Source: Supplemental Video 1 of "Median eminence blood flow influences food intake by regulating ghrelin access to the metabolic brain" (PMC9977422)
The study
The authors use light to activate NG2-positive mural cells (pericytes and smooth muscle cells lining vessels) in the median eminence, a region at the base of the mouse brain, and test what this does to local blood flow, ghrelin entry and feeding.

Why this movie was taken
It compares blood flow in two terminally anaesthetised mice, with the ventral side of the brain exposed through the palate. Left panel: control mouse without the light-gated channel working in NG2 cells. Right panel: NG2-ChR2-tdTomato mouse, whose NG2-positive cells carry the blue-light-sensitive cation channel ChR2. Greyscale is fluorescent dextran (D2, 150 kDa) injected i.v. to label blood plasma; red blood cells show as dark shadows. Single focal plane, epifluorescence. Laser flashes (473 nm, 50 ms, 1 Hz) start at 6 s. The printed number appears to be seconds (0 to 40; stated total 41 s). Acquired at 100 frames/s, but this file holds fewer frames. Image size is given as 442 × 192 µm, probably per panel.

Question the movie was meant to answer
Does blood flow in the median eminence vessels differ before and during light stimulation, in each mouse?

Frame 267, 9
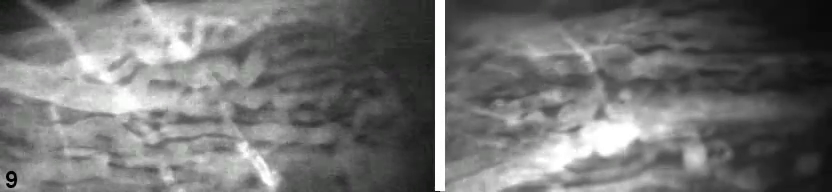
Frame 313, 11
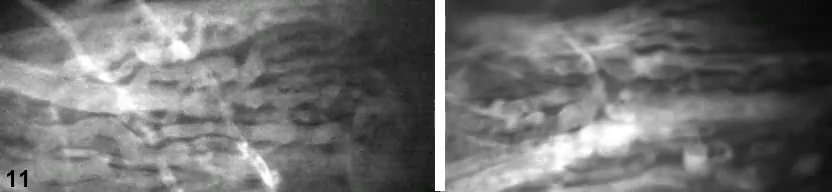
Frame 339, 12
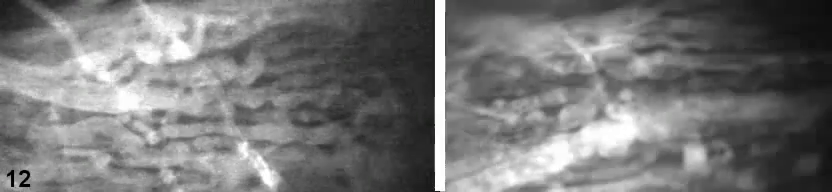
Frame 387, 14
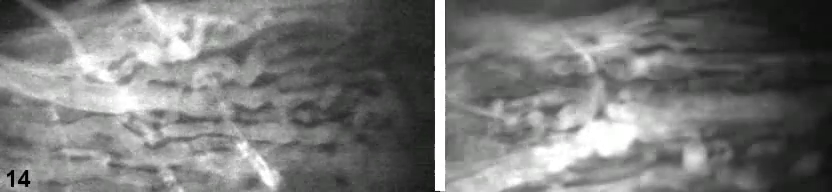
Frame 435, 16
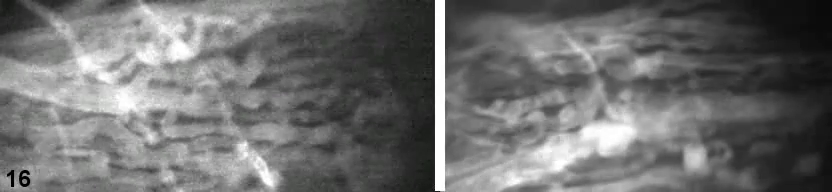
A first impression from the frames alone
Plasma-rich blood gathers at the trunk junction late in each stall and clears in each fast phase. The junction's dextran signal peaks near 10, 14, 19, 25, 29-30 and 35 s, often late in a row stall or just after it, and falls to about resting level near 21-22, 27, 32 and 38 s. Red cells exclude dextran, so this is probably a cyclic change in local haematocrit, in which plasma and red cells are separated when flow is low. It would mean mural activation changes blood composition as well as speed, and so hormone and oxygen delivery. An alternative is that the vessel distends in depth, or shifts in focus, when downstream resistance rises, because epifluorescence sums light over depth.

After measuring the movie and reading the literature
Vessel glow pulses as capillary flow stops, restarts
In one mouse, after light activated the contractile cells around brain-base vessels, one vessel junction brightened and dimmed six times, about every five seconds, with each peak at or just after the restart of flow in a nearby capillary row; a cycling mix of plasma and red cells may be the reason, but this was not tested directly.

What could not be tested comes first: the movie has no red-cell label and no depth information, and trunk flow is too fast to follow, so blood composition was not measured. A texture-based attempt was inconclusive. The cycle also fails to repeat in the one other movie, where 9 of 9 regions only dim after stimulation.

What is seen is solid but narrow: one junction, one mouse, six cycles. The junction is steady before the flashes (225, sd 2.8) and then peaks at 9.4, 14.1, 19.2, 24.4, 30.4 and 35.0 s, a rhythm of 0.19 Hz. Four of six troughs return to resting brightness. Display clipping is heavy, but rarely clipped pixels nearby show the same trace, and the image shifts by no more than 0.1 px. None of four control regions shows the rhythm.

The nearby capillary row stalls, briefly reverses and restarts. All six junction peaks come 0-0.9 s after a row speed-up, though two of eight speed-ups have no peak. Brightness trails row speed by 1.26 s (r = -0.78, 0 of 500 surrogates as strong), while stall and fast averages barely differ. So the junction brightens through a stall and clears after flow resumes; it does not simply mirror speed.

A cycling plasma to red-cell mix is the leading explanation, at 45%. At the junction flanks the signal is multiplied with edges moving under 1 px, where simulated round distension needs 2.5-5 px, and three chosen patches darken in antiphase. Several results count against it. Bright segments in the Y-branch arrive after the junction peak in five of six cycles, so they do not fill it. Trunk flanks further left fit an added offset as well as a gain, the far trunk has a slower rhythm, and the whole panel brightens with the junction. Depth-only distension (25%) and low-shear clumping of red cells (15%) remain open. With about one period of baseline, and an unstated ventilation rate, the cause of the rhythm is also open.

The source paper reports slower velocity and narrower vessels. Its only figure of this experiment, Fig 2, and its supplement show no cycling or composition. Haematocrit oscillations are known from models, ChR2 pericyte stalls from cortex, and similar vessel rhythms from other tissues. What is left as new is one example of the combination in the median eminence. Altered hormone or oxygen delivery is untested. Two-colour, optically sectioned imaging of cells and plasma would decide.

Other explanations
1. Distension as downstream resistance rises, 0.25. For: brightness fills and empties with a quarter-cycle lag, whole-panel signal rises, fixed-threshold width rises. Against: flank edges at the junction move under 1 px where simulated round distension needs 2.5-5 px. Depth-only distension is not excluded and could not be tested.
2. Reversible red-cell clumping at low shear, 0.15. For: blood image intensity rises on stop-flow and resets on restart in channels (PMC6082273); the label is a 150 kDa dextran. Against: I estimate 0.25-0.3% plasma dextran from the dose in Methods, versus about 0.78% used to induce clumping in rats (PMC4605724). Clumping in this mouse was not measured.
3. Focus or small tissue movement, 0.10. Against: shift at most 0.1 px, square not in step. For: sharpness of two reference patches varies by several percent.
4. Laser light, bleaching, scaling or compression, 0.05. Against: flashes removed, period about 5 s and not 1 s, opposite signs in neighbouring vessels.
Driver of the rhythm: vasomotion, network instability, or ventilation. Ventilation rate is not given (tracheotomy), and only 6 s of baseline (about one period) exist, so a pre-existing slow rhythm is poorly excluded.

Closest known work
Nearest in idea: PMC9270315 (opened), models in which plasma skimming plus haematocrit-dependent viscosity give self-sustained flow and haematocrit oscillations; it cites oscillations in vivo and in vitro. Differs: theory, no mural-cell activation.
Nearest in experiment: PMC7201096 (opened), ChR2 pericyte activation slows and sometimes stalls cortical capillary flow. Differs: no rhythm or brightness cycle in the passages read.
Also opened: PMC7571285, local calibre change redistributes haematocrit in microchannels; PMC9481242, optogenetic arteriole constriction; PMC9259887, same group's method in islets, velocity; PMC10771846, SMA-negative mural cells, no relevant passage found; PMC4188025, mouse vasomotion at 0.25 per s; PMC6345695, hamster arterioles at 0.05-0.22 Hz, one closing its lumen each cycle; PMC6082273 and PMC4605724, clumping.
Left as new: one example of an about 0.19 Hz junction brightness cycle phase-locked to capillary stop-go flow during mural-cell activation in the median eminence.

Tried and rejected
- 'Bright when slow, dim when fast': rejected (zero-lag r -0.26, p 0.34; stall mean 238.5, fast 234.7). It is a lagged relation.
- Y-branch plasma segments as the source of junction brightness: not supported; they come later in 5 of 6 cycles.
- Whole trunk sharing the rhythm: narrowed; the far trunk peaks at 0.061 Hz.
- Absolute junction peak values: rejected for clipping; repeated on rarely saturated pixels.
- Maximum-gradient width: too noisy at the junction; replaced by flank fits with a synthetic positive control.
- Trunk texture and frame correlation as a cell count: inconclusive.
- Bright patch at the top, a step up at about 9.7 s that lasts: unexplained, does not follow the cycle.
- Repeat in Video 2: none.

